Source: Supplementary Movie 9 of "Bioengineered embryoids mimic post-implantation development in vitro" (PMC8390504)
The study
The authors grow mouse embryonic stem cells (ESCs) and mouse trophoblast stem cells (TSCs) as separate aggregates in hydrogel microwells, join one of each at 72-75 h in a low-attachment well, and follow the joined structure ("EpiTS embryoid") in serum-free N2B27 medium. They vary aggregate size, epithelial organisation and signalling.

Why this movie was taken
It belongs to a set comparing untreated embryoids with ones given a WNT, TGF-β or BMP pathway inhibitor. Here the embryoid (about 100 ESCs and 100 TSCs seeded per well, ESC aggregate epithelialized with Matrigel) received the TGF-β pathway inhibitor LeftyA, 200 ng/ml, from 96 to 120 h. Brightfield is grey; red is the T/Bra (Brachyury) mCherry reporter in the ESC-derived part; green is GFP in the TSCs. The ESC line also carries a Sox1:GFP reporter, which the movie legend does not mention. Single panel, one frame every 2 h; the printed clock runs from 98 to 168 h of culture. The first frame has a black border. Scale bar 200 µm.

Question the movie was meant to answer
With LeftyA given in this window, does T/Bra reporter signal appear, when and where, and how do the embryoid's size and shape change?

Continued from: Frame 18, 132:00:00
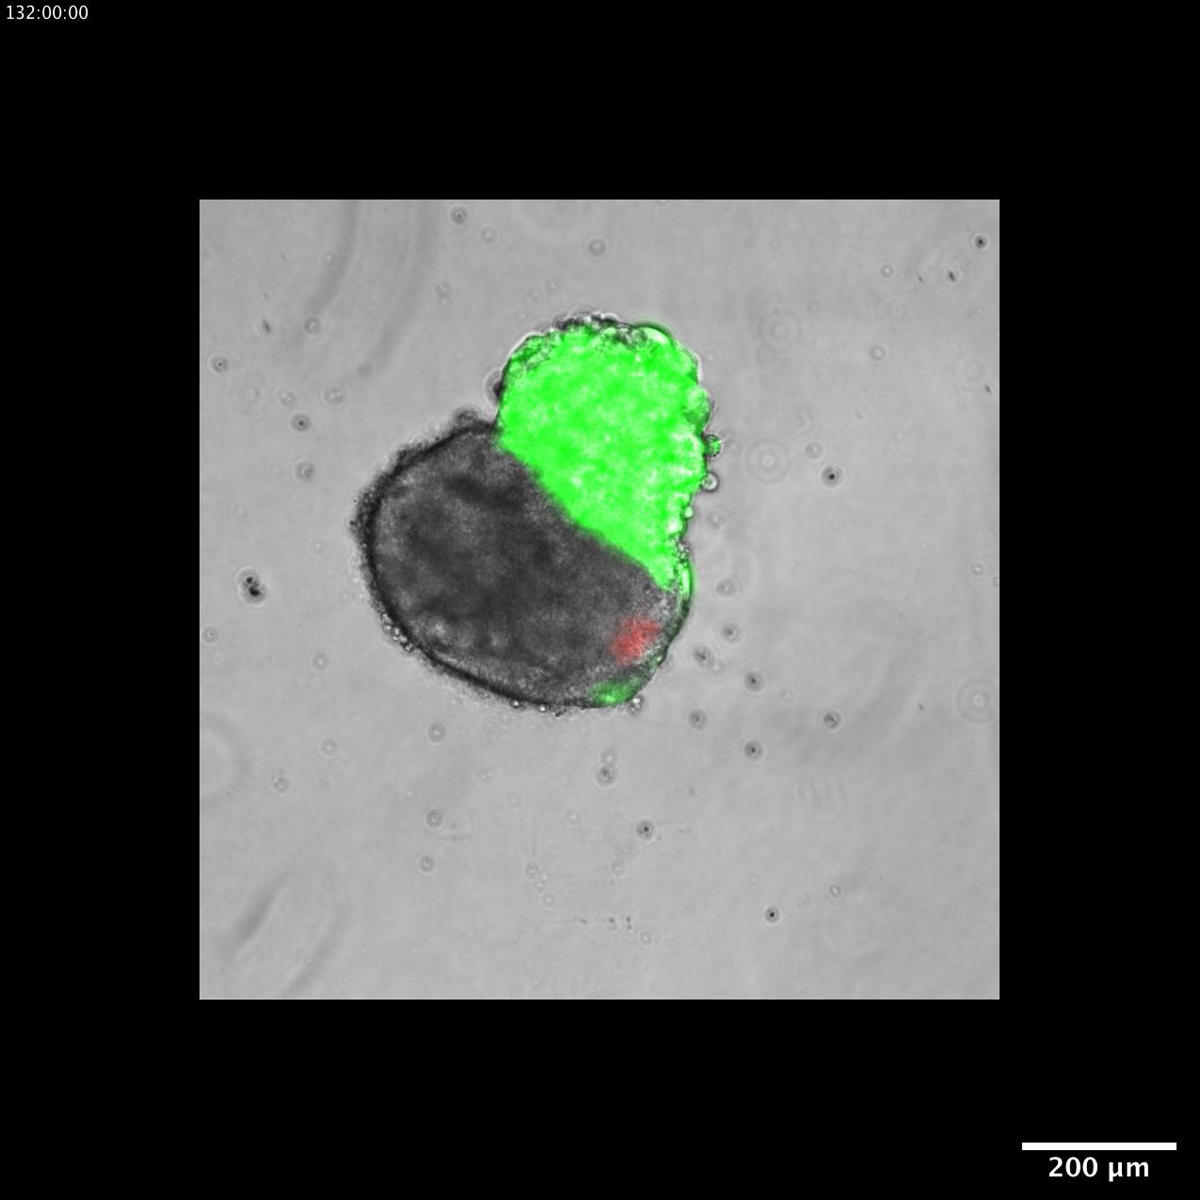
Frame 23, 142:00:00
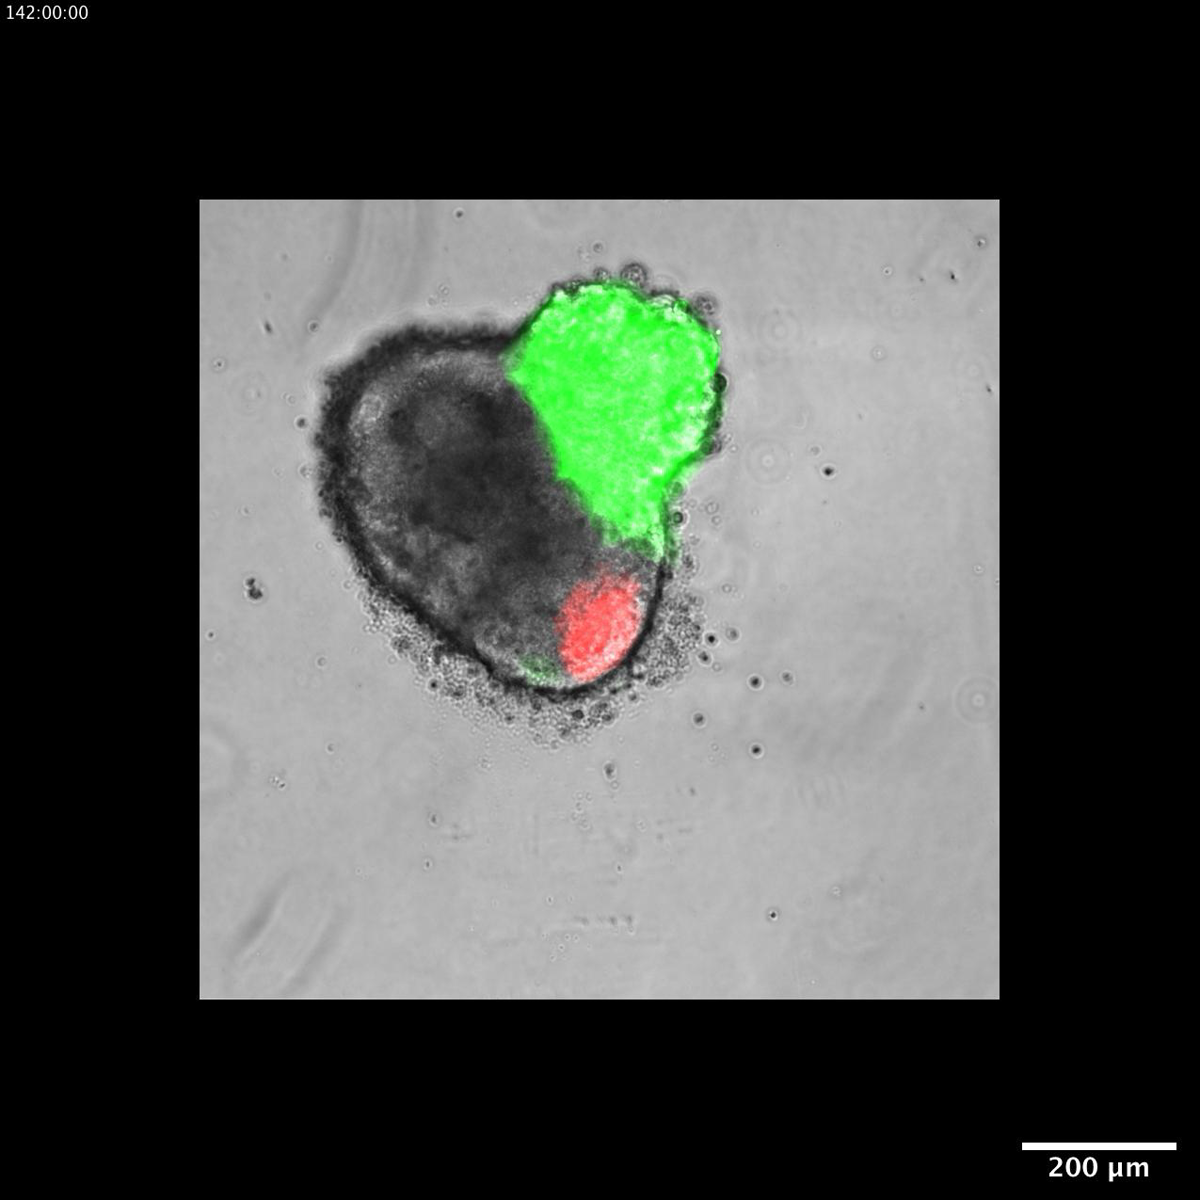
The ESC compartment consolidates its asymmetry: the T/Bra domain brightens and expands steadily from about 60 µm to roughly 100 × 150 µm, yet stays a single patch at one end. Newly activated neighbours, proliferation and mCherry accumulation could all contribute; WNT–Nodal feedback is a plausible driver of spread. The rest of the compartment, including most of the TSC boundary, remains T/Bra-negative.

The ESC part now lengthens, from roughly 450 to 550 µm, along the axis joining the T/Bra pole to the opposite end. The T/Bra end narrows, but much of the growth lies at the negative end, so this is not simply outgrowth of T/Bra cells; rotation may add to it. The TSC mass does not enlarge visibly.

The flank GFP-positive cells dwindle and the polar patch fades, through loss, death or turning out of view. Abundant shed cells and fragments appear by 142 h outside a still-smooth epithelium, suggesting increased cell death.

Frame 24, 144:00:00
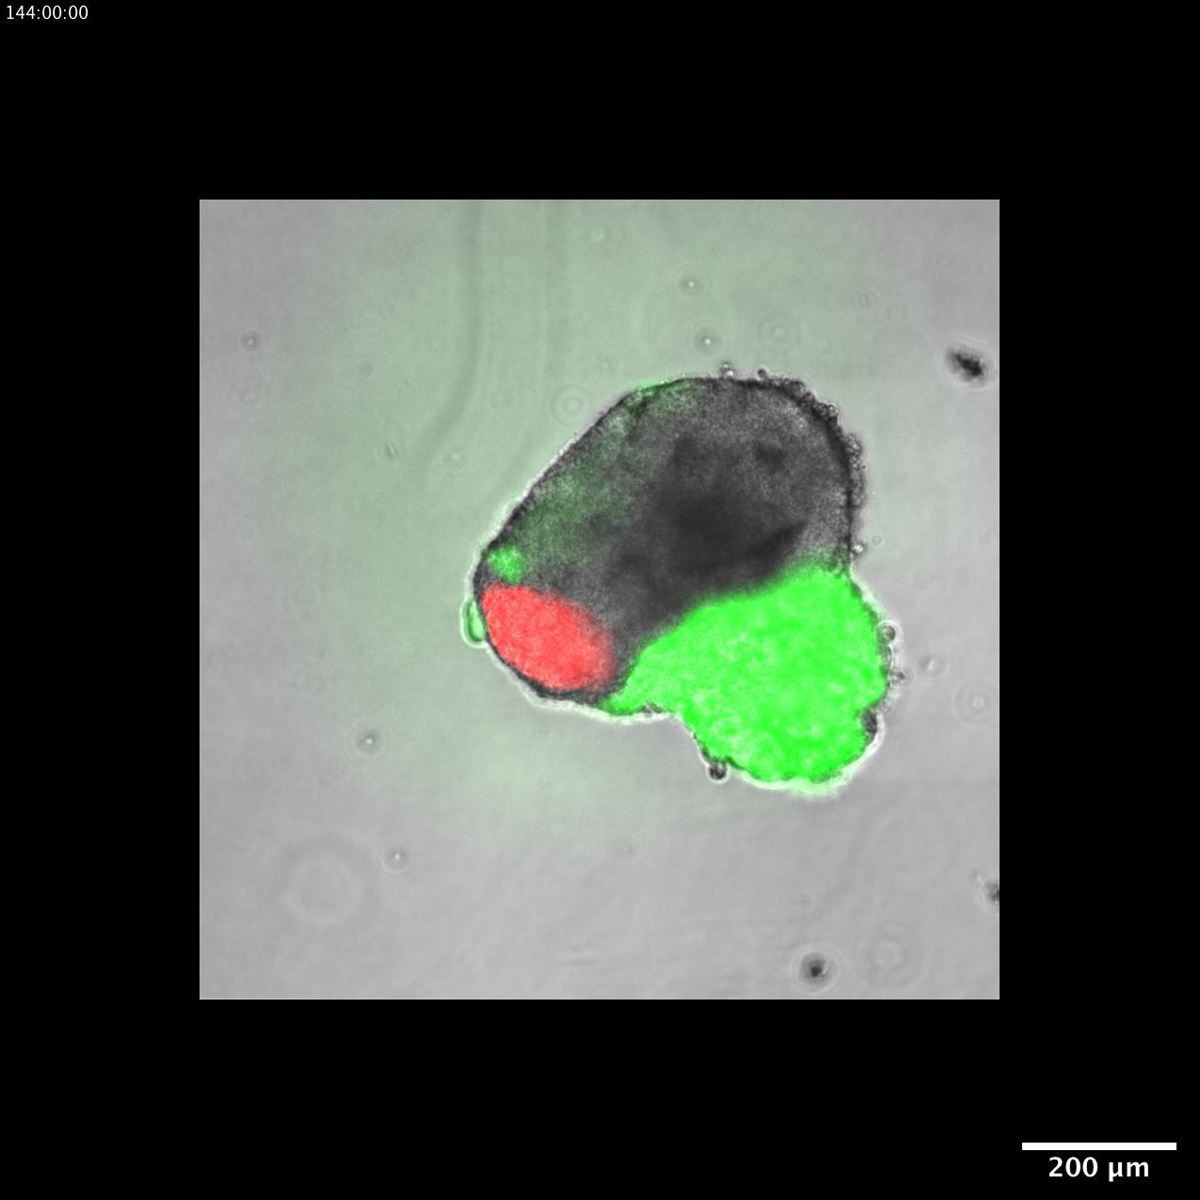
The T/Bra-positive state persists as one compact domain at the same end of the ESC compartment, beside the TSC boundary, even though the embryoid has turned by roughly a quarter turn or more. The domain now measures about 115 × 200 µm, roughly half as large again in area as at 142 h, and looks more uniform. Some of that gain may be real recruitment or mCherry accumulation, but two hours with a changed view and changed imaging cannot show a growth burst. The ESC part does not visibly lengthen.

The shed cells have mostly vanished, as at 120 h, again probably through medium exchange, leaving a smooth epithelium.

A diffuse GFP signal now appears along the T/Bra-negative ESC flank opposite the TSCs. Its position away from T/Bra would suit early Sox1 activation, a neural fate, but GFP-channel background also rose, so weak signal or haze may simply have become visible. The compact GFP patch beside T/Bra is bright again, so its earlier fading was probably not loss or death.

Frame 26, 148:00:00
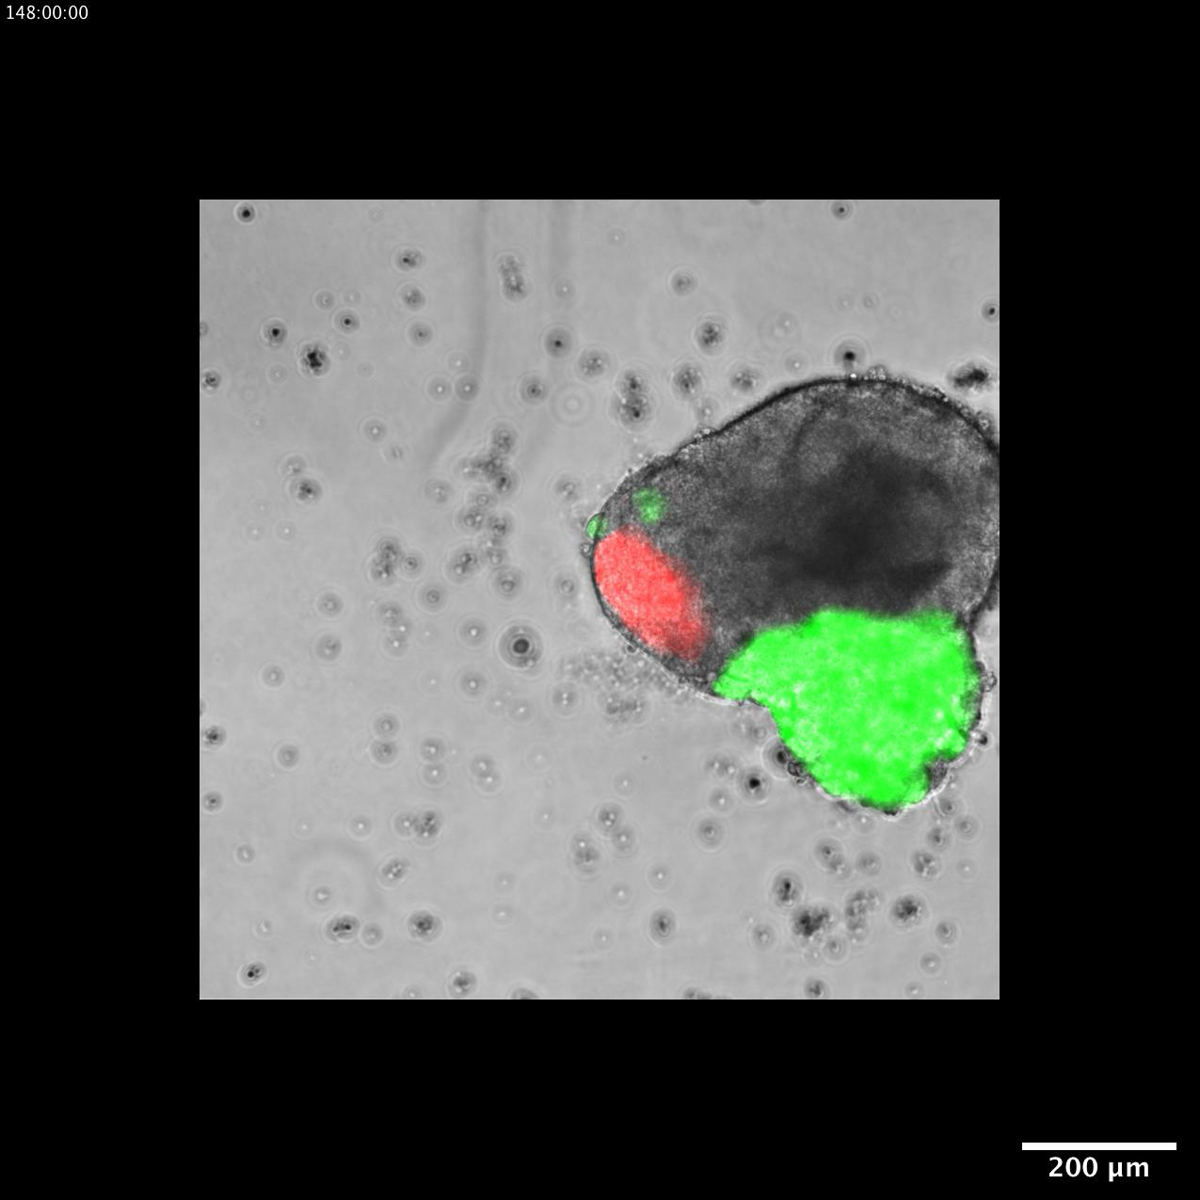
The ESC compartment maintains its T/Bra-positive state in the same single domain, still roughly 200 µm long and 100 µm wide, with no second domain or clear spread. Its margin toward the TSCs now grades off across T/Bra-negative tissue. This could reflect weaker reporter in bordering cells or a tilted view, but gives no sign of T/Bra cells dispersing. The ESC part tapers more toward the T/Bra end, perhaps through tissue reshaping, although the embryoid also turns and its opposite end leaves the field by 148 h, so elongation cannot be judged.

The diffuse ESC-flank GFP vanished by 146 h together with the background haze, so the earlier hint of Sox1 activation is not supported. Two small GFP patches persist near the T/Bra pole, probably stray TSCs.

Loose cells litter the well by 146 h; many are probably earlier shed cells that settled after medium exchange rather than a burst of death. Fine fragments gathering beside the T/Bra–TSC flank by 148 h may be newly shed.

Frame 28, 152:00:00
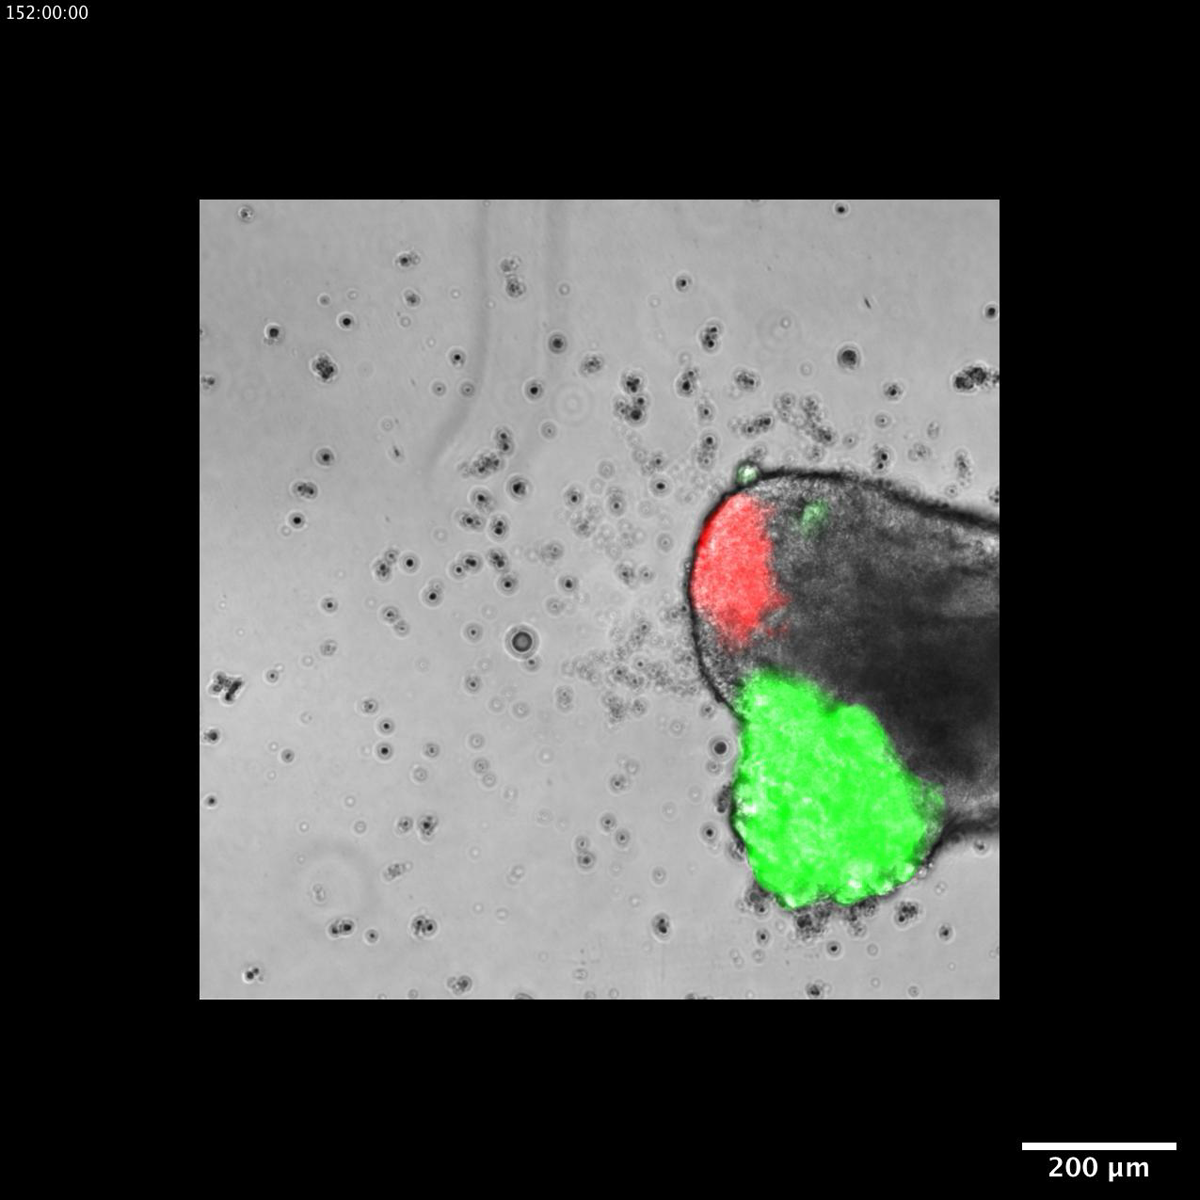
The ESC compartment keeps its T/Bra-positive state as one cap at the same end, still roughly 200 × 110 µm and separated from the TSCs by a thin T/Bra-negative strip. A self-sustaining WNT–T/Bra programme could maintain it, but the movie does not test this. At 150 h a separate T/Bra speck, about the size of one or two cells, lies some 30 µm beyond the domain's end away from the TSCs, near the inner GFP patch; it is not distinguishable at 152 h. By 152 h the inner margin near the TSC-facing end looks ragged, with small T/Bra-positive specks toward the core. A few cells may be moving inward or switching on the reporter, but sharper focus and a marked turn between 150 and 152 h could also reveal this texture. The domain barely enlarges and leads no protrusion, and elongation remains unmeasurable because more of the ESC part has left the field.

One GFP-positive cell or small cluster bulges from the rim at 150 h and sits rounded outside it by 152 h, supporting a surface TSC, perhaps being shed. The other patch dims.

The fine fragments stay in place as the embryoid moves away, so they have settled on the well floor.

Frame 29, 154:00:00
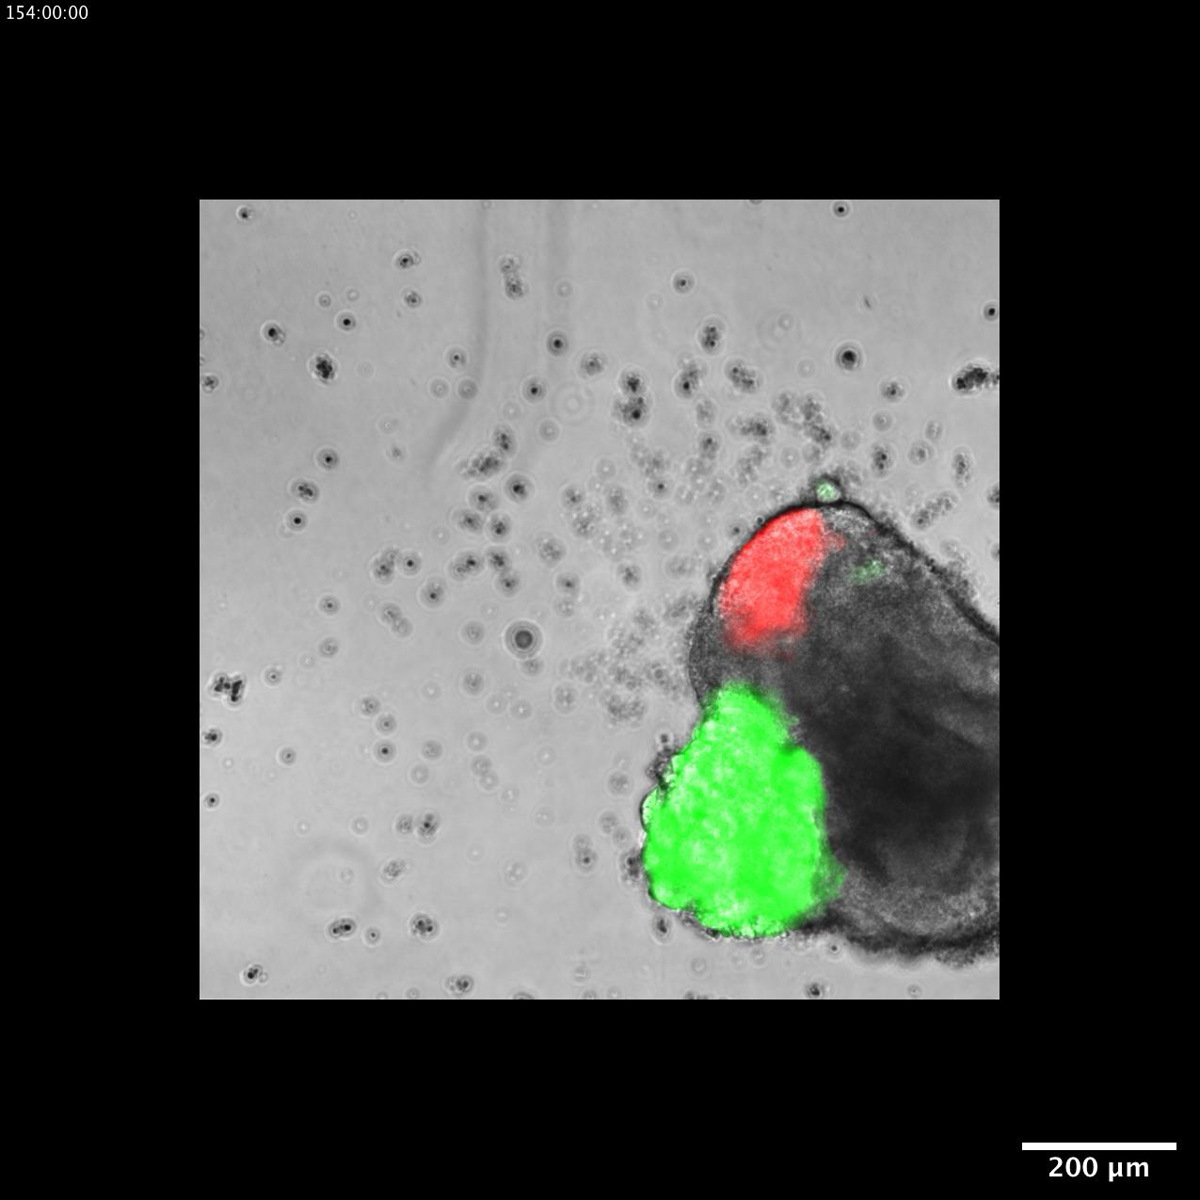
The ESC compartment holds its T/Bra-positive state as a single domain while the embryoid turns by about 25°. The domain turns with the tissue beneath it, as expected for a stable group of committed cells inside the ESC part. At roughly 210 × 125 µm it is only slightly larger than at 152 h, a gain too small to separate from the turn. The distinct specks at its TSC-facing inner corner give way to a faint fringe, and a small spur now marks the other end, away from the TSCs. Changed view and focus could account for the specks, as could local reporter activity or cell movement. The T/Bra-negative strip beside the TSCs remains.

The rounded GFP-positive cell or cluster travels with the rim rather than staying with the settled debris, so it is still attached and has not been shed. The inner GFP patch also persists, though fainter.

The turn brings into view more of the T/Bra-negative ESC part beyond the TSC boundary. Its pale curved bands could be folded epithelium or a cavity edge, but brightfield cannot decide. Elongation remains unmeasurable.

